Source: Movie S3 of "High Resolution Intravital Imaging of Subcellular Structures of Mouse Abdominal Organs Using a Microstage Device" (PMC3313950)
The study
The authors built a small metal support, the "microstage", that holds part of an abdominal organ slightly raised above the body of an anaesthetised mouse. They image the organ with a thin stick-type water-immersion objective on a laser scanning microscope, and test what can be seen in the living animal, where breathing and heartbeat move the tissue.

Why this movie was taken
It is an edited version of a liver recording made with the microstage. Left panel: liver cells of a GFP-LC3 transgenic mouse (green); GFP-LC3 labels autophagic membranes (autophagosomes and their precursors, phagophores). Right panel: vasculature in red, labelled with an injected near-infrared intravascular probe (AngioSense; 750 IVM in the related figure). One focal plane, scanned continuously at 0.9 Hz for about 53 s; frames with streak artifacts were then removed, so the time between frames shown is not constant. The frames were not computationally aligned. No clock is printed. Scale bar 20 µm.

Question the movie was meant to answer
In the frames kept, how much does the liver tissue shift or distort, and what detail can be made out in the cells and vessels?

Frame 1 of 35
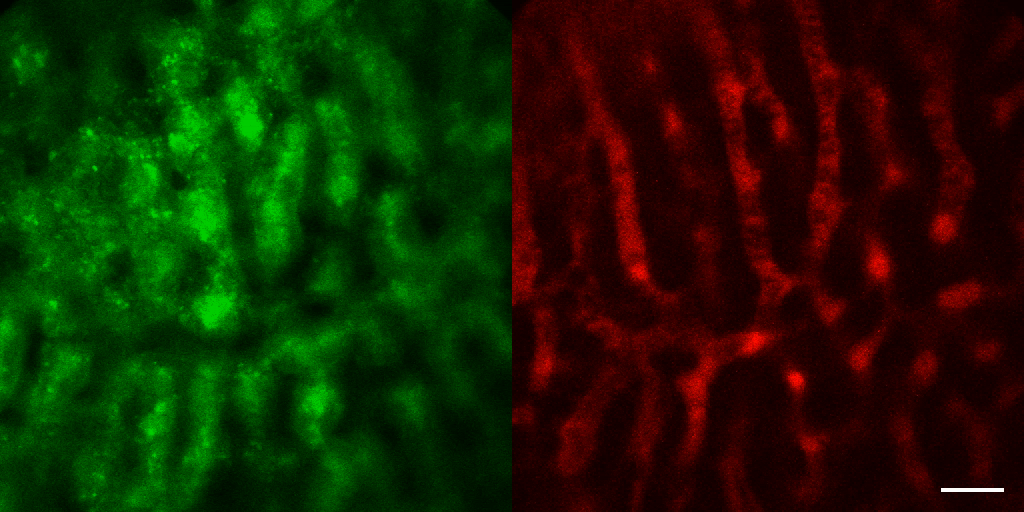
This is the liver of a living, anaesthetised mouse, where plates of hepatocytes alternate with sinusoids, the narrow capillaries that carry blood across each lobule toward a central vein. Sinusoidal endothelium is known to be fenestrated, so plasma exchanges readily with hepatocytes. The hepatocytes express GFP-LC3, which is diffuse in the cytosol until it is lipidated onto phagophores and autophagosomes, where it concentrates as puncta. AngioSense marks the plasma, and red cells exclude it. Breathing and heartbeat push on this soft organ, and the experiment asks whether the microstage restrains it enough to keep such detail readable.

At this moment the tissue is well resolved. GFP-LC3 fills elongated hepatocyte cords, and the gaps between them broadly match the AngioSense-filled sinusoids, which run roughly parallel, about 7–8 µm wide, and join a transverse channel, possibly a collecting vessel. Fine GFP-LC3 puncta are clearest in the cords above that channel, consistent with autophagic structures, though a single frame cannot show whether they are forming or being cleared. Dark bands across several sinusoids are probably red cells, suggesting perfusion, but flow needs later frames. The brightest AngioSense spots may be vessels turning through the focal plane or probe taken up by Kupffer cells.

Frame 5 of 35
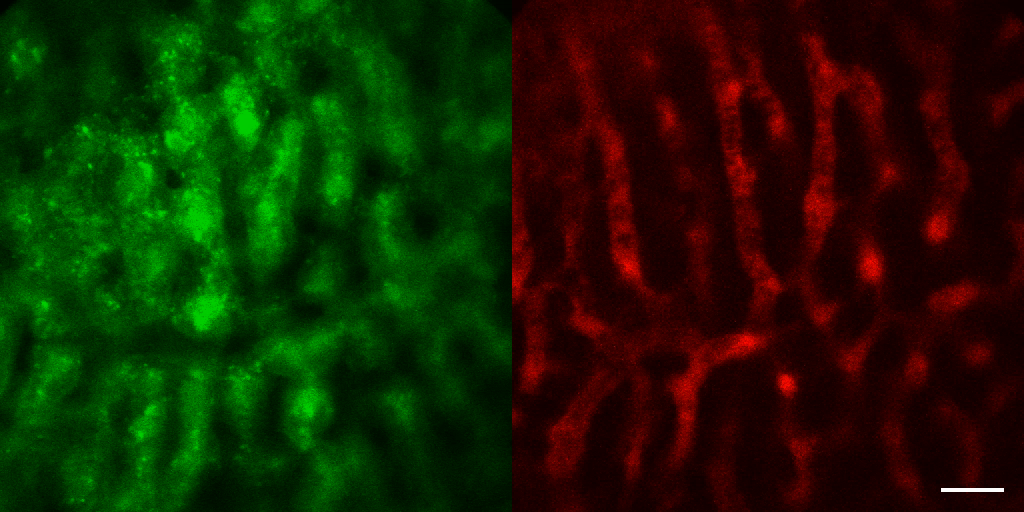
The sinusoids keep carrying blood while the tissue around them is jolted once and recoils. The red-cell-sized dark gaps in the AngioSense-labelled plasma change position and spacing from frame to frame within vessels whose walls and branches stay recognisable, which strengthens the case for perfusion. About one scan per second is probably too slow to follow individual cells here, so direction and speed stay unresolved.

One scan is missing between frames 3 and 4, and the unedited companion recording shows the liver jerking sideways in it, probably with a breath. Frame 4 catches the recoil: hepatocyte cords and sinusoids well above the channel sit about 4–6 µm to the side, those beyond it less than 2 µm. Each scan takes about 1.1 s and records the upper tissue first, so most of this apparent shear is recoil during the scan rather than lasting distortion. By frame 5 the lobule has swung back, about 1–4 µm from where it began.

GFP-LC3 puncta remain distinct in the same cord regions, with no resolvable autophagosome formation or loss. Several bright AngioSense spots stay fixed relative to the tissue; the one ending the long left-hand sinusoid dims at frame 4 and recovers by frame 5, so passing cells or focus explain it best.

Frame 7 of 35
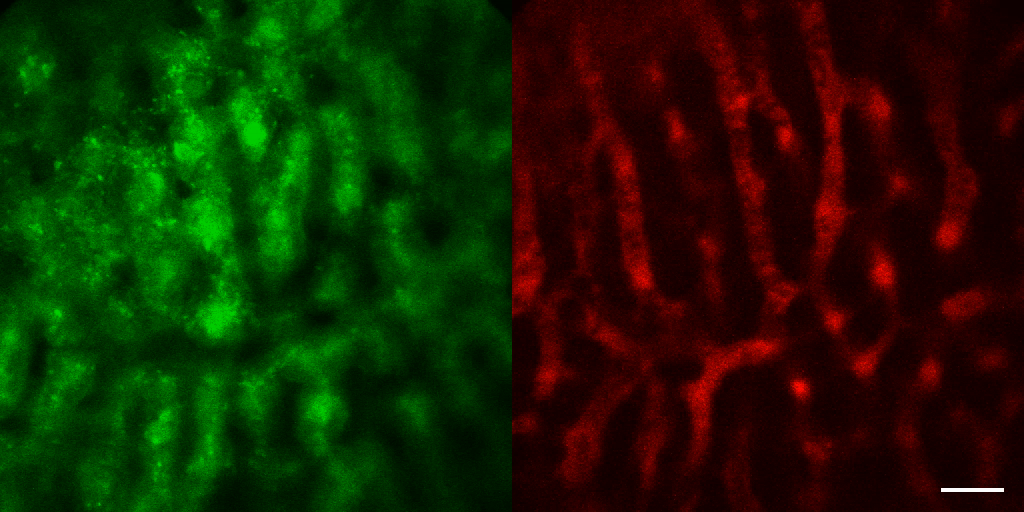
The lobule is pushed sideways as a connected sheet, probably by a breath. Frame 6 differs from frame 5 by only about 0–2.5 µm, but the scan missing before frame 7 contains a sudden sideways jerk in the unedited companion recording, and at frame 7 hepatocyte cords and sinusoids are still about 5–6.5 µm from where they were. The sideways part, 4–5 µm, is nearly equal above and beyond the collecting channel; tissue above it moves slightly more along the vessels, so deformation is mild. The direction matches the jolt at frame 4. Whether it springs back is not yet visible.

The vessel network itself hardly changes. The fine loop and short twig beside the central sinusoid were already present at frames 5 and 6; at frame 7 dark bars crossing the loop become distinct, which fits red cells inside it. Small brightness differences elsewhere need no altered blood supply.

The dark gaps in AngioSense-labelled plasma again rearrange within the sinusoids, consistent with continuing perfusion. Clusters of GFP-LC3 puncta travel with their cords, so this interval gives no evidence of autophagosome formation or clearance.

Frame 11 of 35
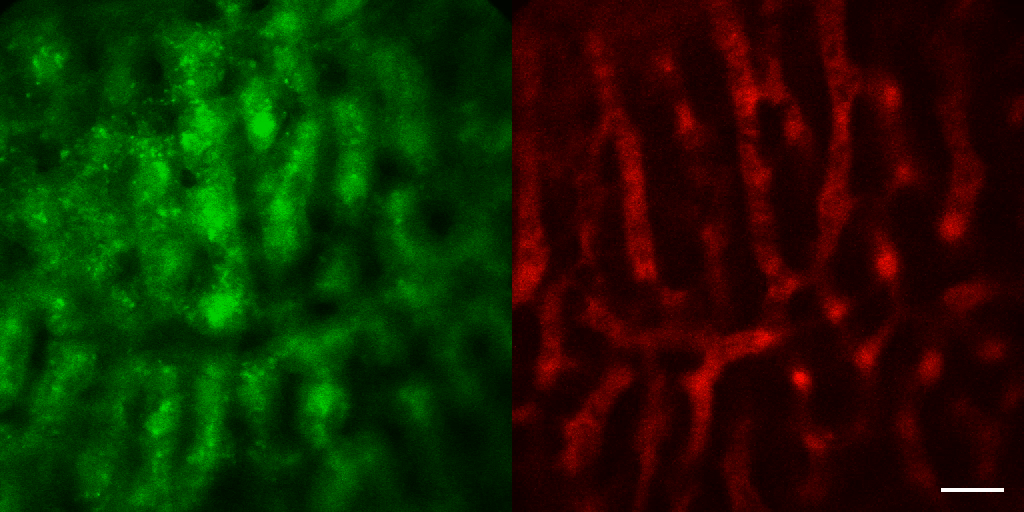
The liver settles, then is jolted again. From frame 7 to 8 it relaxes by up to about 2 µm, and through frames 8–10, three consecutive scans, it moves less than 1 µm, so the supported lobule is almost still between jolts. The scan missing before frame 11 contains another sideways jerk in the unedited companion recording, probably a breath. At frame 11 the upper sinusoids and hepatocyte cords lie about 4–5 µm to the same side as at frame 7, while tissue beyond the collecting channel lies about 2 µm away. The upper tissue is scanned first, so it is caught earlier in the recoil; this explains the uneven shift better than a softer upper region.

The transverse channel and the upper part of the left-hand sinusoid become slightly clearer, fitting a small depth change. The fine loop stays in view, although its dark bars blur.

Dark bars in the AngioSense-labelled plasma keep rearranging while the vessel walls are nearly still in frames 8–10, so tissue motion is an unlikely cause and red-cell passage is better supported. GFP-LC3 puncta stay clustered in the same cords, with no resolvable autophagosome turnover.

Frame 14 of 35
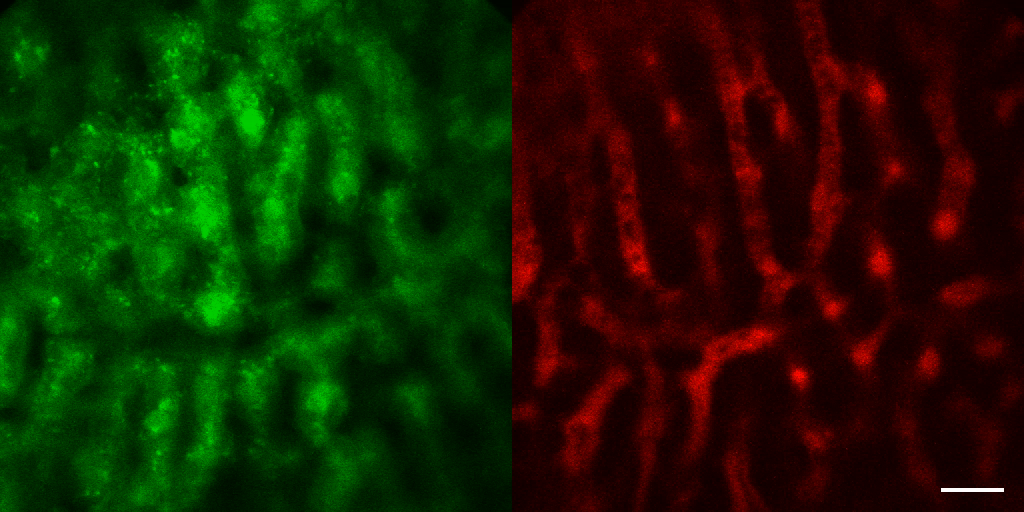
The lobule finishes its recoil and settles. In the scan directly after frame 11 the hepatocyte cords and sinusoids well above the transverse channel slide back by about 3 µm, up to 5 µm in places, while tissue near and beyond the channel moves about 1 µm because it had already returned when it was scanned. From frame 12 to 14 the lobule drifts only about 1 µm more. This is elastic return after a jolt, not a new push, and no jerk separates these frames.

The upper part of the left-hand sinusoid dims between frames 11 and 14, and the left part of the transverse channel dims a little. Dark bars are again distinct in the fine loop, which itself stays in view. Slight depth changes with the recoil could produce this, though red cells entering the loop would look the same.

Dark gaps in the AngioSense-labelled plasma rearrange, becoming distinct in the lower left-hand sinusoid, consistent with red cells still passing. GFP-LC3 puncta move with their cords and stay resolvable, with no detectable autophagosome turnover.

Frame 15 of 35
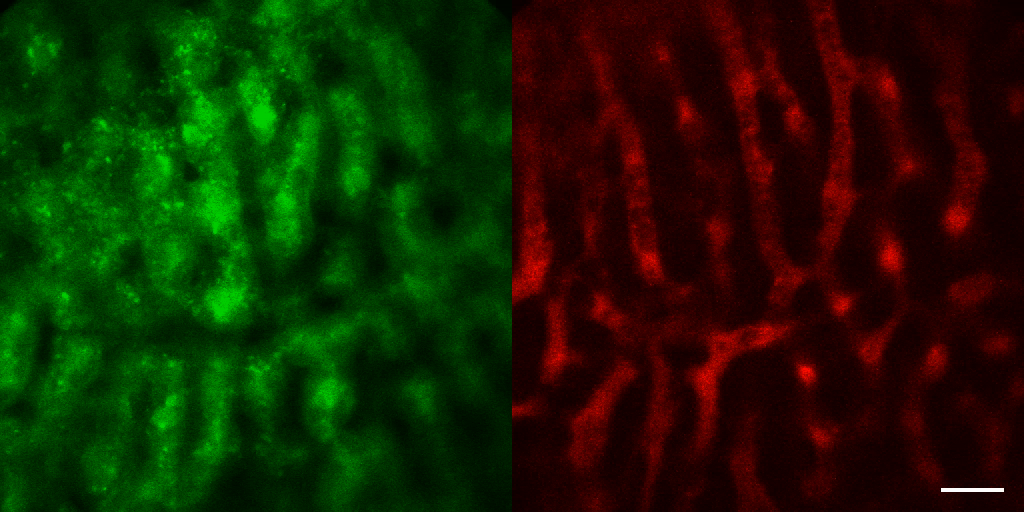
The lobule is jolted again, to the same side as at frames 7 and 11, probably by the next breath; the scan missing before frame 15 shows a sideways jerk in the unedited companion recording. Hepatocyte cords and sinusoids above the transverse channel are displaced by about 4 µm, and tissue beyond it by about 2.5 µm. This jerk came early in the missing scan, so most of the recoil was over before frame 15 began, which explains why the shift looks more like shared translation than at frame 11.

The upper part of the left-hand sinusoid fills in again, as at frame 11, and the fork joining the two central sinusoids becomes more continuous. The fine loop stays in view. Recurrence in the same phase of the jolt favours repeatable depth shifts over vessels opening or closing.

Dark gaps in the AngioSense-labelled plasma are rearranged in the left-hand and central sinusoids, consistent with red cells still passing. GFP-LC3 puncta remain distinct and travel with their cords, with no resolvable autophagosome formation or loss.

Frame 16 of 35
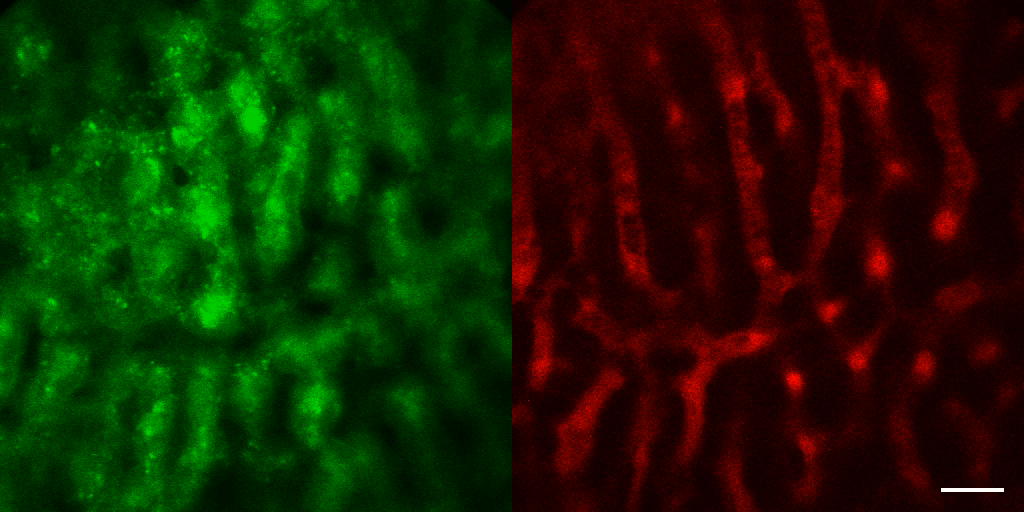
The lobule swings back almost as one sheet, reversing the displacement at frame 15. Hepatocyte cords and sinusoids on both sides of the transverse channel return by about 3–5 µm, with only about 1–2 µm of difference along the vessels' length. The scan missing between these frames has no streak in the unedited companion recording and shows the tissue partway back, so the recoil here takes about two seconds and is not a fresh push.

The left part of the transverse channel becomes slightly more continuous with neighbouring branches, while the upper left-hand sinusoid dims and the fork joining the two central sinusoids weakens on one side. Opposite changes in nearby vessels suggest slight tilt or depth change rather than altered flow.

In the left-hand sinusoid, a sharper AngioSense-excluding gap about 10 µm long is rimmed by plasma. A fainter gap occupied nearly the same place at frame 15, so it could be a slow or lodged leukocyte or a few red cells in file, or successive cells. GFP-LC3 puncta travel with their cords, without resolvable turnover.

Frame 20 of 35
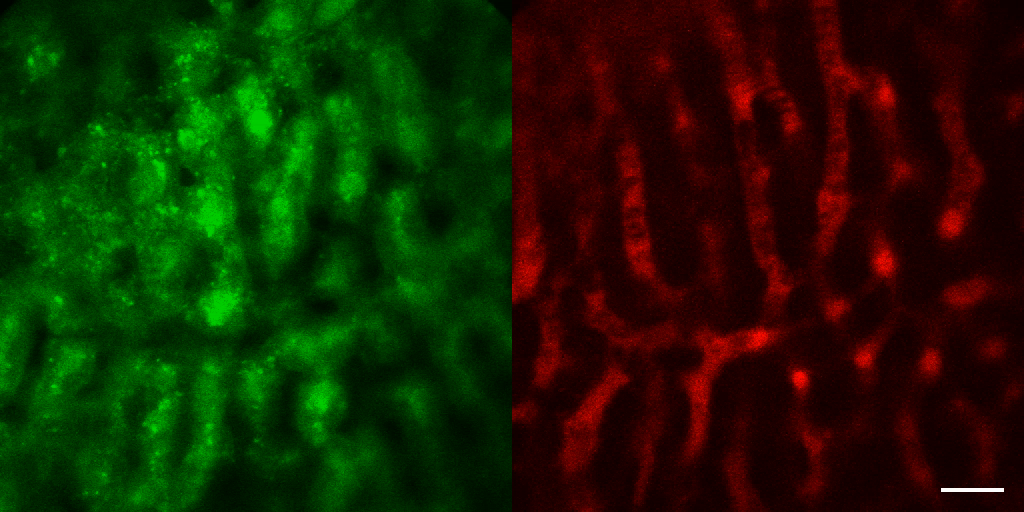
Blood keeps moving through the sinusoids while the lobule stays within about 1–2 µm from frame 16 to 19. A sideways jerk falls in the scan missing between frames 17 and 18, but the tissue has returned by frame 18, and gaps in the AngioSense-labelled plasma also change between consecutive scans, so tissue motion alone cannot explain them. In the left-hand sinusoid the long gap breaks into bars, then becomes one round hole close to mouse red-cell size, then a broader gap about 8 µm further from the channel, and finally several bars. This turnover makes the lodged leukocyte suggested at frame 16 unlikely; passing red cells, singly or in groups, fit better. Plasma-rich and cell-rich stretches also replace one another in the central sinusoid.

At frame 20 the lobule is caught recoiling from another jerk, about 2–4 µm to the side and more above the transverse channel, which is scanned first. Sharp dark bars now cross the fine loop, so it probably carries red cells too, and a dark gap interrupts the upper left-hand sinusoid, which is faint.

GFP-LC3 puncta travel with their cords, without resolvable autophagosome turnover.

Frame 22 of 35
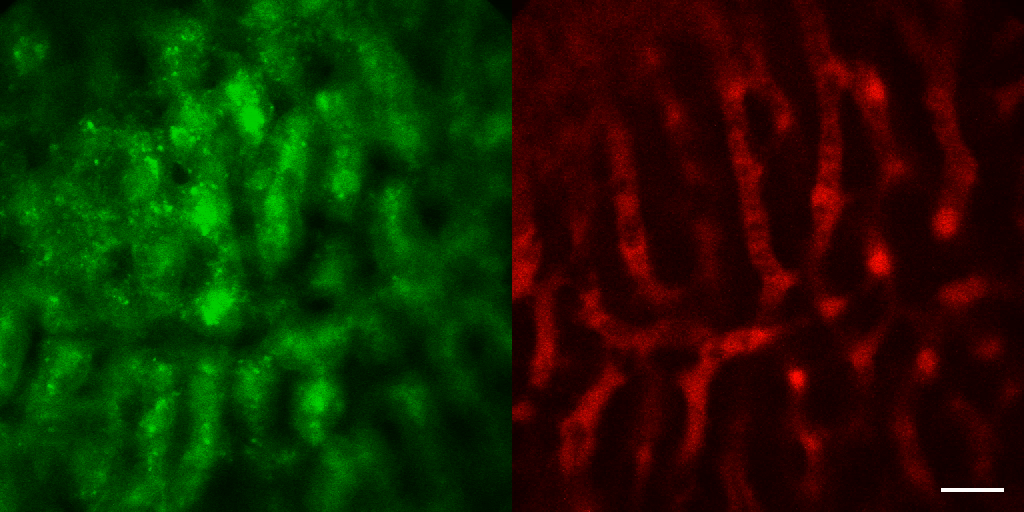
The lobule recoils and comes to rest. Hepatocyte cords and sinusoids well above the transverse channel slide back by about 2.5 µm by frame 21, up to 4 µm in places, while tissue beyond the channel, already nearly back when it was scanned, moves less than 1 µm; frame 22 then differs from frame 21 by under 1 µm. The upper left-hand sinusoid almost disappears, although the fine loop stays visible, so the two do not simply alternate.

Blood in the left-hand sinusoid is now slow. Between frames 21 and 22, consecutive scans, the same sequence of plasma band and dark gap reappears shifted only about 1.5 µm, away from the channel, while the tissue is still. Red cells there seem to creep rather than race past. In other vessels the pattern still changes: the bars crossing the loop fade, and a dim stretch of the central sinusoid just below it refills by frame 21. Beyond the channel, a sinusoid holds an oval gap at frames 21 and 22, possibly a slower cell or successive cells.

GFP-LC3 puncta stay resolvable in their cords, with no detectable autophagosome turnover.

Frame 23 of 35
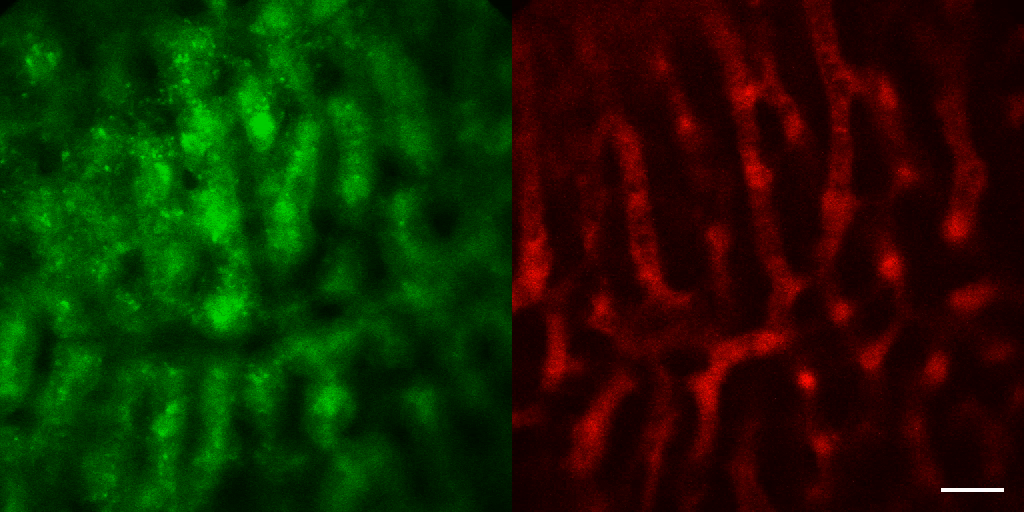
The lobule is pushed sideways as one sheet, probably by the next breath; the scan missing before frame 23 contains a jerk near its start in the unedited companion recording, so most of the recoil was over before frame 23 was scanned. Hepatocyte cords and sinusoids on both sides of the transverse channel lie about 3–4 µm from frame 22, with little shear.

A different slice of the vessel network comes into view. The left part of the channel dims, while the left-hand sinusoid now ends in an arch where its upper part used to run, a short vessel between it and the central sinusoid sharpens, and the central sinusoid's link to the channel fills in. The fine loop stays visible. These mixed changes fit tilt or depth change better than rerouted blood, although passing red cells could contribute to the link.

In the left-hand sinusoid the bright plasma band moves about 2 µm further from the channel, so its red cells still creep. The oval gap beyond the channel is replaced by AngioSense-labelled plasma, so a firmly lodged cell is unlikely. GFP-LC3 puncta travel with their cords; altered brightness in a few patches probably reflects focus, with no resolvable autophagosome turnover.

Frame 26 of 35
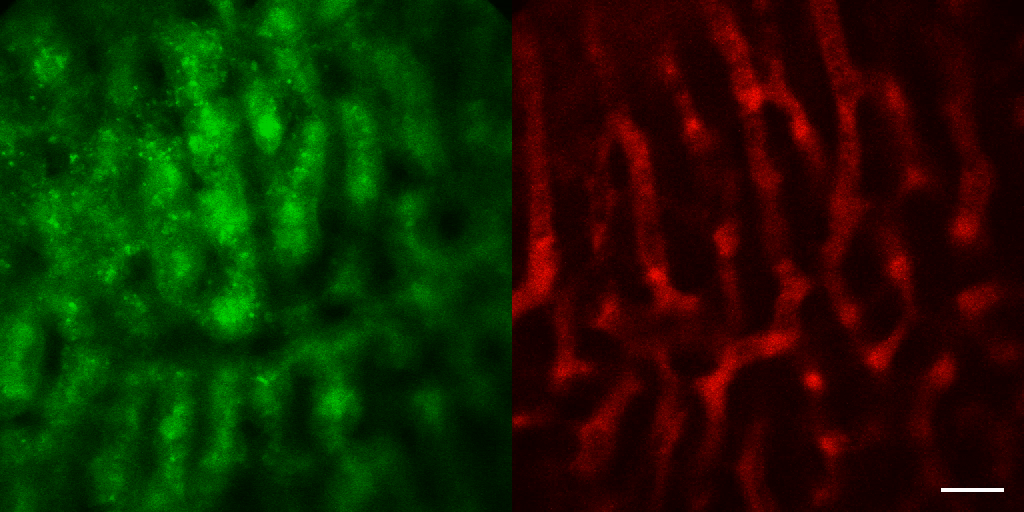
Red cells creep along the left-hand sinusoid while the tissue barely moves: through frames 23–25, consecutive scans, the lobule shifts only about 1 µm, and the plasma band and neighbouring dark gaps advance about 3 µm away from the transverse channel. Elsewhere exchange is quicker: a dark gap crosses an oblique sinusoid beyond the channel at frame 24 and largely refills with AngioSense-labelled plasma by frame 25.

By frame 26 the lobule has been jolted about 3–4 µm further to the same side as at frame 23, with little shear, again after a missing scan that contains a sideways jerk in the unedited companion recording, probably a breath. It lies about 6 µm from where it began. Holes in the left-hand sinusoid blur, a short sinusoid beside the central one extends toward the channel, and the fork joining the two central sinusoids loses its link on one side, again suggesting a depth change or tilt.

GFP-LC3 puncta travel with their cords, some softer at frame 26. A short bright streak just beyond the channel is already faint at frames 23–25 and strongest at frame 26, so an existing structure coming into focus is likelier than autophagosome formation.

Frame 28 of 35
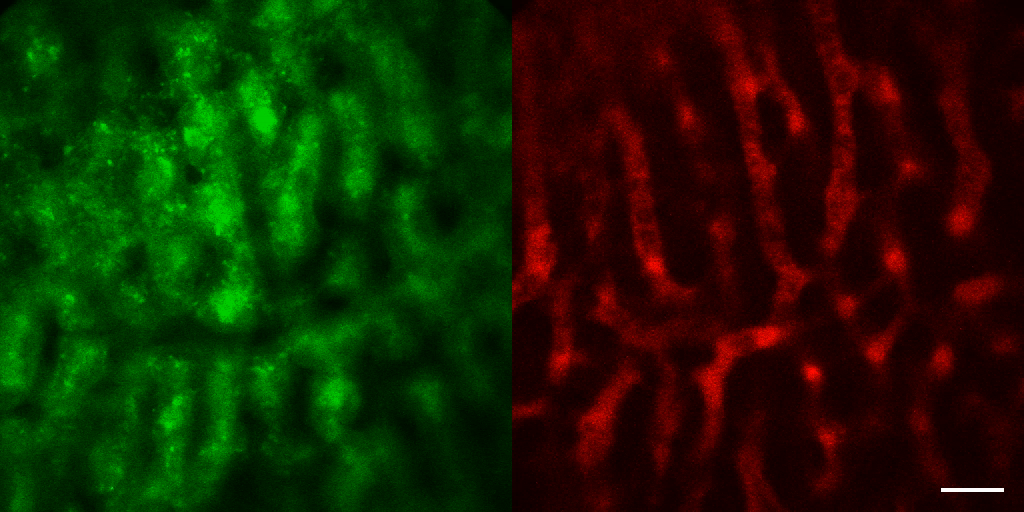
Red cells in the left-hand sinusoid stand in a slow file. From frame 26 to 27, consecutive scans, their pattern moves by no more than about 0.5 µm, and by frame 28, after two missing scans, by only about 2 µm, still away from the transverse channel. A ladder of small holes and bars is then readable, helped by better focus. Such crawling suggests that flow in this vessel is weak. In the right-hand central sinusoid dark bars appear, and a dim gap at its upper fork in frames 26 and 27 becomes a round, plasma-rimmed hole at frame 28, so one slow cell coming into focus is possible, as are successive cells.

The lobule holds within about 1 µm to frame 27, then by frame 28 sits about 2–3 µm away, mainly along the sinusoids and on both sides of the channel, with a jerk in the missing scans of the unedited companion recording. The channel's left arm joins its branch more continuously, while the short sinusoid beside the central one and the right-hand central sinusoid's lower link dim, again favouring tilt or depth change.

GFP-LC3 puncta are slightly more distinct than at frame 26. The bright streak stays strong at frame 27 and is weaker but still present at frame 28, consistent with focus rather than autophagosome clearance.

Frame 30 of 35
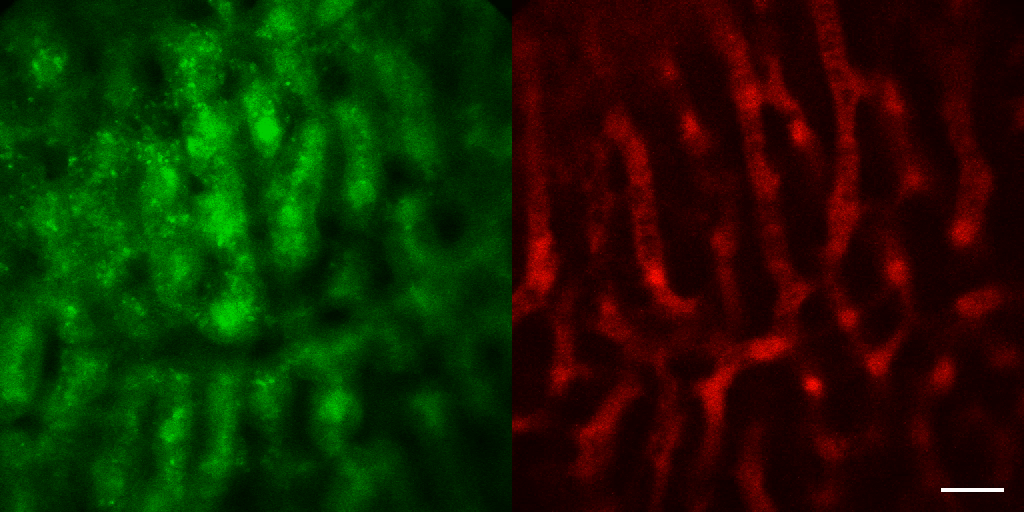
The lobule shifts as one sheet along the sinusoids, probably with another breath. Hepatocyte cords and vessels stay within about 1.5 µm through frame 29; two scans are then missing, with a jerk in the unedited companion recording, and by frame 30 the tissue has moved about 4–5 µm, almost equally above and beyond the transverse channel, so deformation is slight.

The short sinusoid beside the central one extends toward the channel again and the right-hand central sinusoid's lower link refills, while the channel's left arm dims. All three reverse the frame 28 changes, which supports a recurring depth change or tilt over altered blood supply.

In the left-hand sinusoid the ladder of red-cell gaps is almost unmoved between frames 28 and 29, consecutive scans, and advances only about 1 µm by frame 30, so its cells are close to standing still. In the right-hand central sinusoid, the round plasma-rimmed hole is no longer distinct at frame 29; by frame 30 a smaller gap lies at the fork, with bars above it, so cells there probably move on.

GFP-LC3 puncta keep their places in the cords, and the short bright streak beyond the channel is distinct again, supporting focus rather than autophagosome turnover.

